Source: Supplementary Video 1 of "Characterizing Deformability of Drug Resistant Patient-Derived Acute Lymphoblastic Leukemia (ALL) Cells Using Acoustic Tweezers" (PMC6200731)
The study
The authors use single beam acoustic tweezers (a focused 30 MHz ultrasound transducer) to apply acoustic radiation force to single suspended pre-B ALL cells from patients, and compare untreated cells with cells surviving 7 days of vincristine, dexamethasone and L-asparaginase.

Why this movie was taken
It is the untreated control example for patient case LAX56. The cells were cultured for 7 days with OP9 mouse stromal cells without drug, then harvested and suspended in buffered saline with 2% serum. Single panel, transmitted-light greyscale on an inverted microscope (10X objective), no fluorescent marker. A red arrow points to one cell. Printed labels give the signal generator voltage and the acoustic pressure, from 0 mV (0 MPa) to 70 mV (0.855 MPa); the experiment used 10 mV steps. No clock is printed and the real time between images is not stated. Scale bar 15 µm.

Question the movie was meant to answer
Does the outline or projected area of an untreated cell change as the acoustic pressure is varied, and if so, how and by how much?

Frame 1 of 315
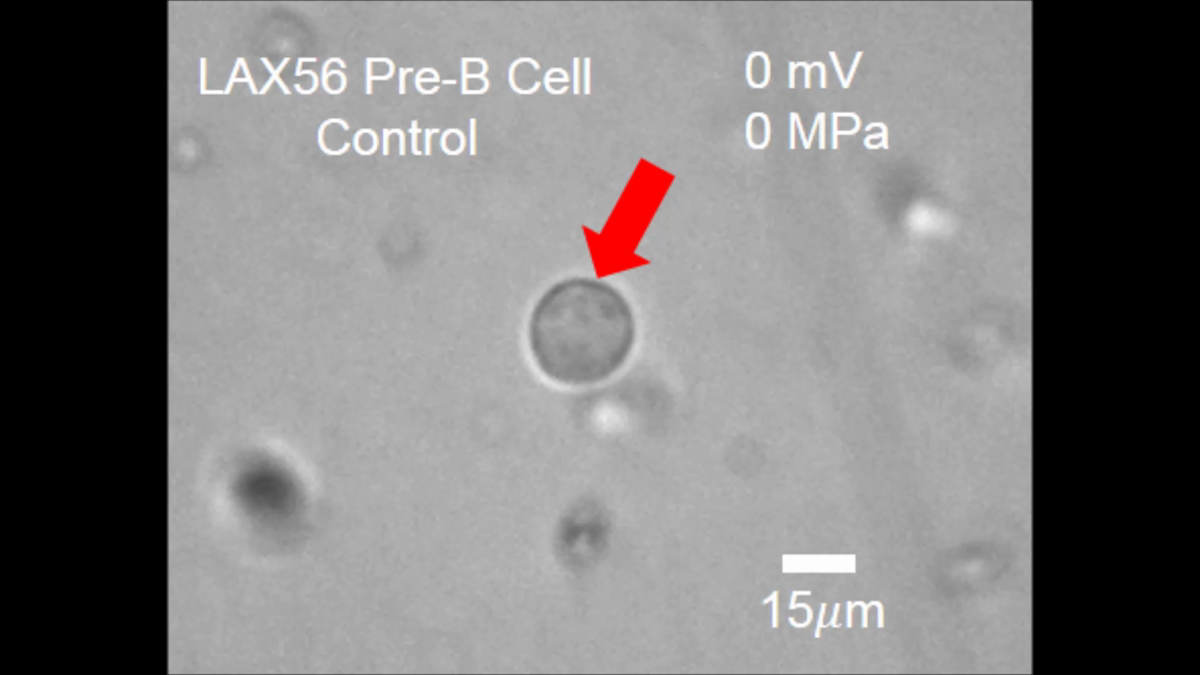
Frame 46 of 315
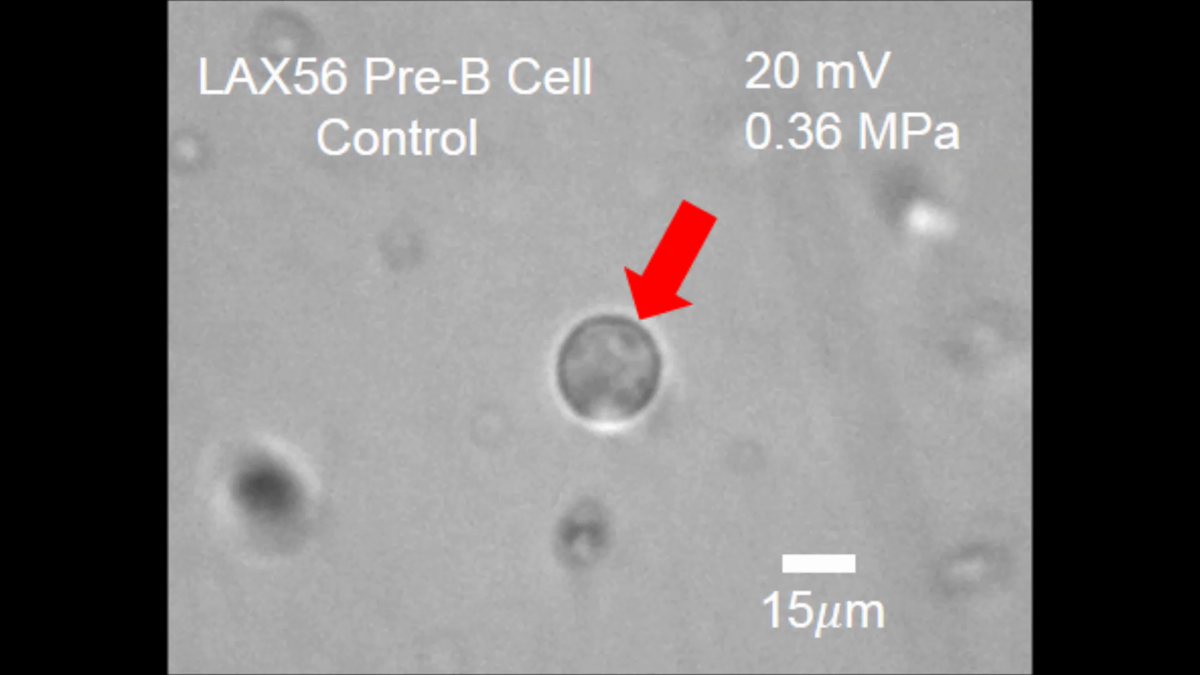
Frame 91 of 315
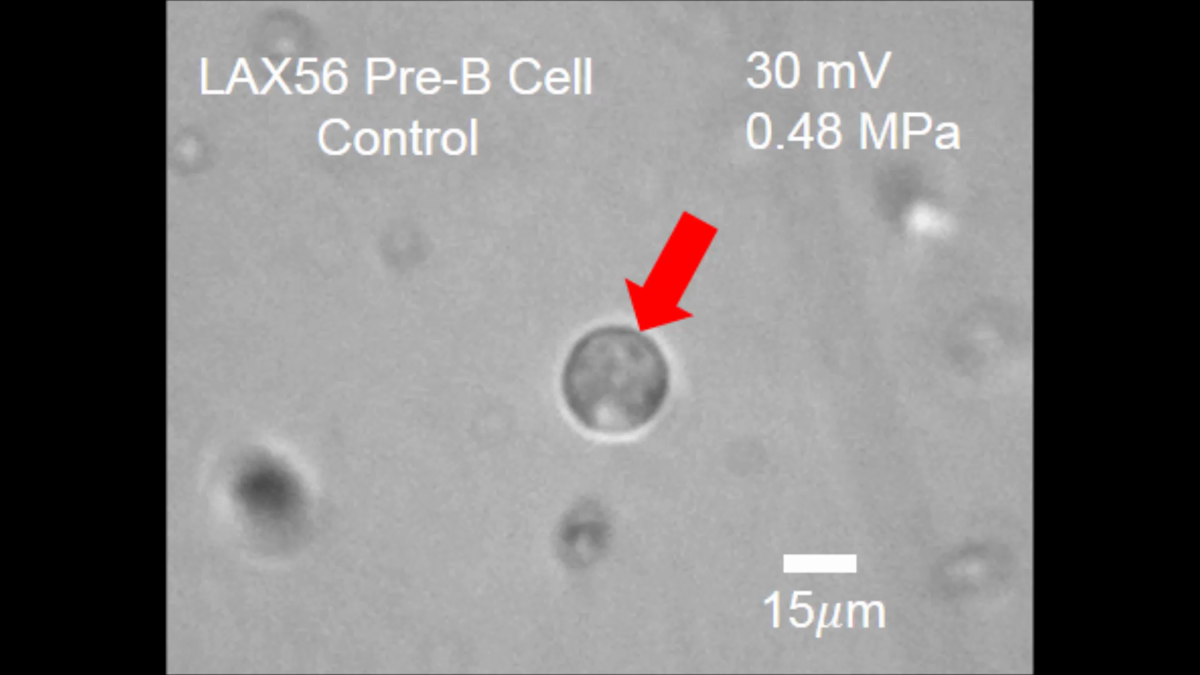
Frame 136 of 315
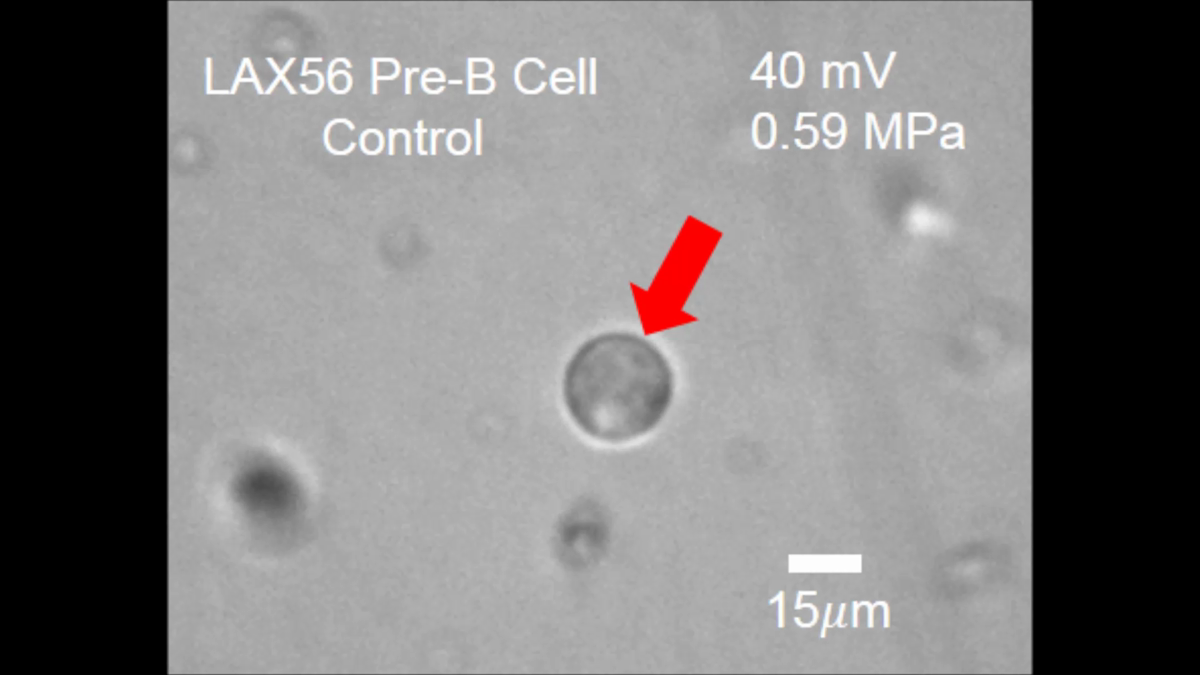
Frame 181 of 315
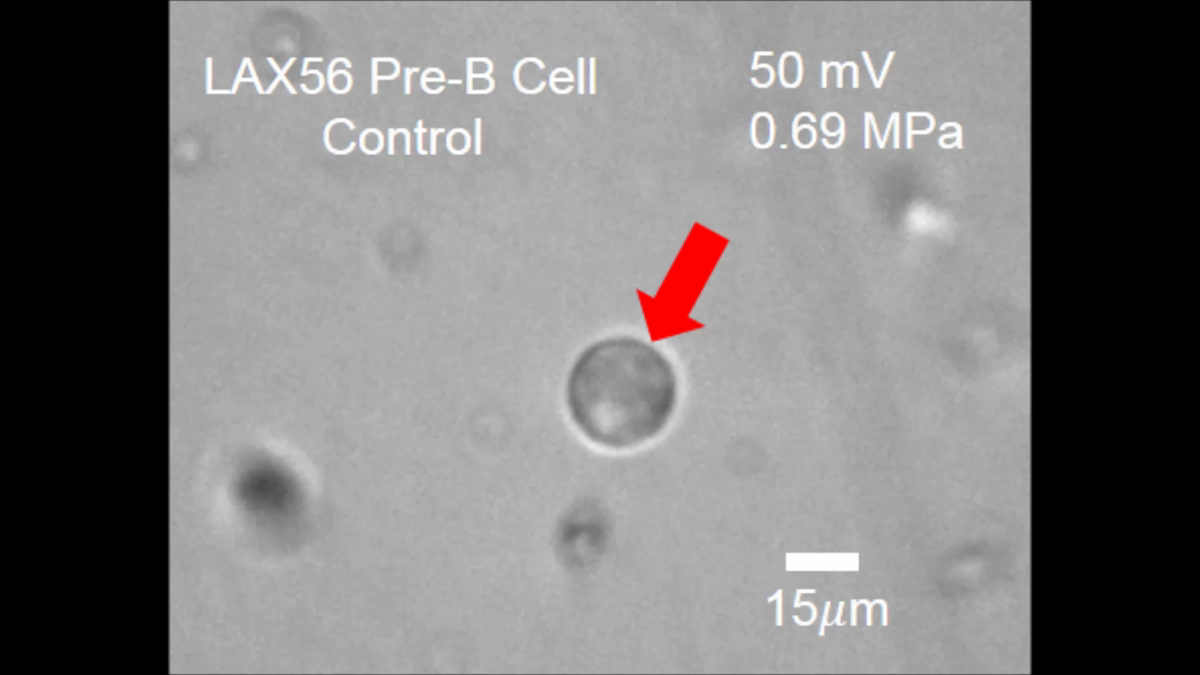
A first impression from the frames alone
Gradual widening fits elastic yielding to radiation force, but slow creep or swelling fits the same curve. The cell stays nearly circular and smooth while its diameter grows 5 to 6% over rest (about 11 to 12% in area by 0.855 MPa), with no sudden onset. Area gain scales with pressure squared at about 15 to 18% per MPa², as a small elastic strain driven by radiation force would. However, the printed pressures squared are about 0.13, 0.23, 0.35, 0.48, 0.61 and 0.73 MPa² from 20 to 70 mV, so pressure squared rises almost evenly with each voltage step. Growth of about 2% in area per step would look the same if the cell were creeping under a held load or taking up water over time. The series is only ever stepped up, so load and elapsed time cannot be separated.

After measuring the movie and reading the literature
Leukaemia cell outline widens as sound pressure rises
One untreated leukaemia cell looks about a tenth larger in outline at the highest ultrasound pressure, as its authors report, but seven upward-only still pictures cannot tell squashing from slow spreading or swelling, and a small change of focus could imitate much of the effect.

No image in either movie shows pressure held, lowered or removed, and focus was never varied, so the cause of the growth cannot be settled here. What can be checked is one control cell in seven stills.

Its outer outline grows. The steepest edge encloses 11.7% more area at 0.855 MPa, rising at all six steps, close to 15.8% per MPa squared. Scale and background focus are constant and imposed enlargements are recovered. But not every marker agrees. Up to 40 mV the dark rim, edge and halo move out together; from 40 to 70 mV the dark rim falls back to +0.4% while edge and halo go on to 11-12%, and the edge softens. On the debris-free arc the steepest edge gains only 7.4%, unevenly, and the horizontal diameter only 3.9%. The bright spot inside the cell is fixed debris seen through it.

The first reader's warning is right: pressure squared and image order correlate at 0.9994, and the paper gives no hold times. Elastic strain, creep and swelling are not separable.

A further rival was missed. I modelled bright-field images of a sphere. Flattening moves dark rim, edge and halo together. Moving an unchanged sphere about 9 um along the axis gives dark rim -1, edge +9, halo +11%, slope -19%, near the end-point measured here. The optics are assumed, other settings fit less well, and the early steps look more like flattening, so this is a possibility only.

I hold load-related flattening at about 45% and focus or refraction at about 35%. Stiff beads did not grow in earlier work with this kind of trap, while breast cancer cells did, which favours real deformation, though beads need not move or refract as cells do. A rough stress estimate (inference) makes simple elastic strain hard to reach unless the cell is very soft or the dish amplifies the load.

The drug-treated cell in the other movie also enlarges, by 42% or 76% depending on the edge, with edge slope falling almost sixfold. The modelled focus shift does not explain its dark-rim growth, so I make no focus claim for that cell.

The growth itself is the paper's own measurement, stated as 15.9% for this cell and plotted for the group. What remains is a caution about one example: report time, unloading and focus before reading area as softness. The decisive test is stepping pressure up, down and to zero on one cell, with a focus stack and time stamps.

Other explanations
Optical: axial movement of the cell through focus, plus refraction of fixed debris, about 35% as main cause. For: a multislice model of an unchanging sphere moved 9 um along the axis (index contrast 0.03, z -8 to -17) gives dark -1.1, edge +9.1, halo +11.0%, slope -19%; measured full circle 0.4, 11.7, 11.4%, slope -10%, and debris-free arc 2.5, 7.4, 10.5%, slope -19%. Against: index, aperture and focus offset are assumed, so this shows it is possible, not that it happened; other settings fit worse (dark -2 to -5% at contrast 0.02, up to +4.5% at 0.04); at 20-40 mV the markers move together and the slope hardly changes; Gaussian blur alone changes area by 0 to -0.5%; stiff beads did not grow in PMC4897707, though beads need not shift or refract like cells; axial position was never recorded, and a cell already on the dish could not be pushed down.
Slow creep or spreading, about 12%. For: upward-only order, same curve. Against: no direct test; PMC4897707 says seconds suffice to deform other cells.
Water uptake or swelling, about 8%. For: even steps, round cell. Against: no direct test; low mean intensity, about 10 mW/cm2, makes heating unlikely (inference).
Display rescaling and stage focus drift: excluded. Edge noise: unlikely for the full-circle change (3.0 px against SE 0.17 per image), but no repeat image exists to measure true repeatability.

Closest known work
Nearest: PMC6200731 (source, opened): the same cell and the same growth. Left as new: only the critique (order confound, edge-marker disagreement, travel, focus model).
PMC4897707 (opened): 30 MHz trap, breast cancer cells, diameter 1.07-1.16 at 0.71-1.22 MPa, beads unchanged. Same effect in other cells with a bead control; no release or creep test in the passages read.
PMC8433385 (passages): 50 MHz, area said to be proportional to pressure, agarose spheres as calibrators; upward pressure series.
PMC7281163 (passages): on/off images; says the beam can press a cell against the wall.
PMC9046201 (passages): in a dish the trap moves the cell sideways to the focus, matching the travel; pressure-area relation treated as non-linear; notes that photomicrographs can be out of focus.
PMC11935143 (not opened): acoustic creep through cell-anchored beads.

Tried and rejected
Global rescaling or stage drift. Plain Gaussian blur as cause. Bright spot as an intracellular change: fixed debris. Size following sideways travel. Choosing between p^2, p, V and order: p fits the control worse (rms 1.30), the rest are not separable with seven points. Treated cell's fall from 56 to 38% as evidence against swelling: rejected, dark rim keeps rising 60 to 74%. Neighbour cell as unloaded control: present in one still only. Searches for hold/release or swelling in single-beam traps found none, limited to titles and abstracts of open papers.

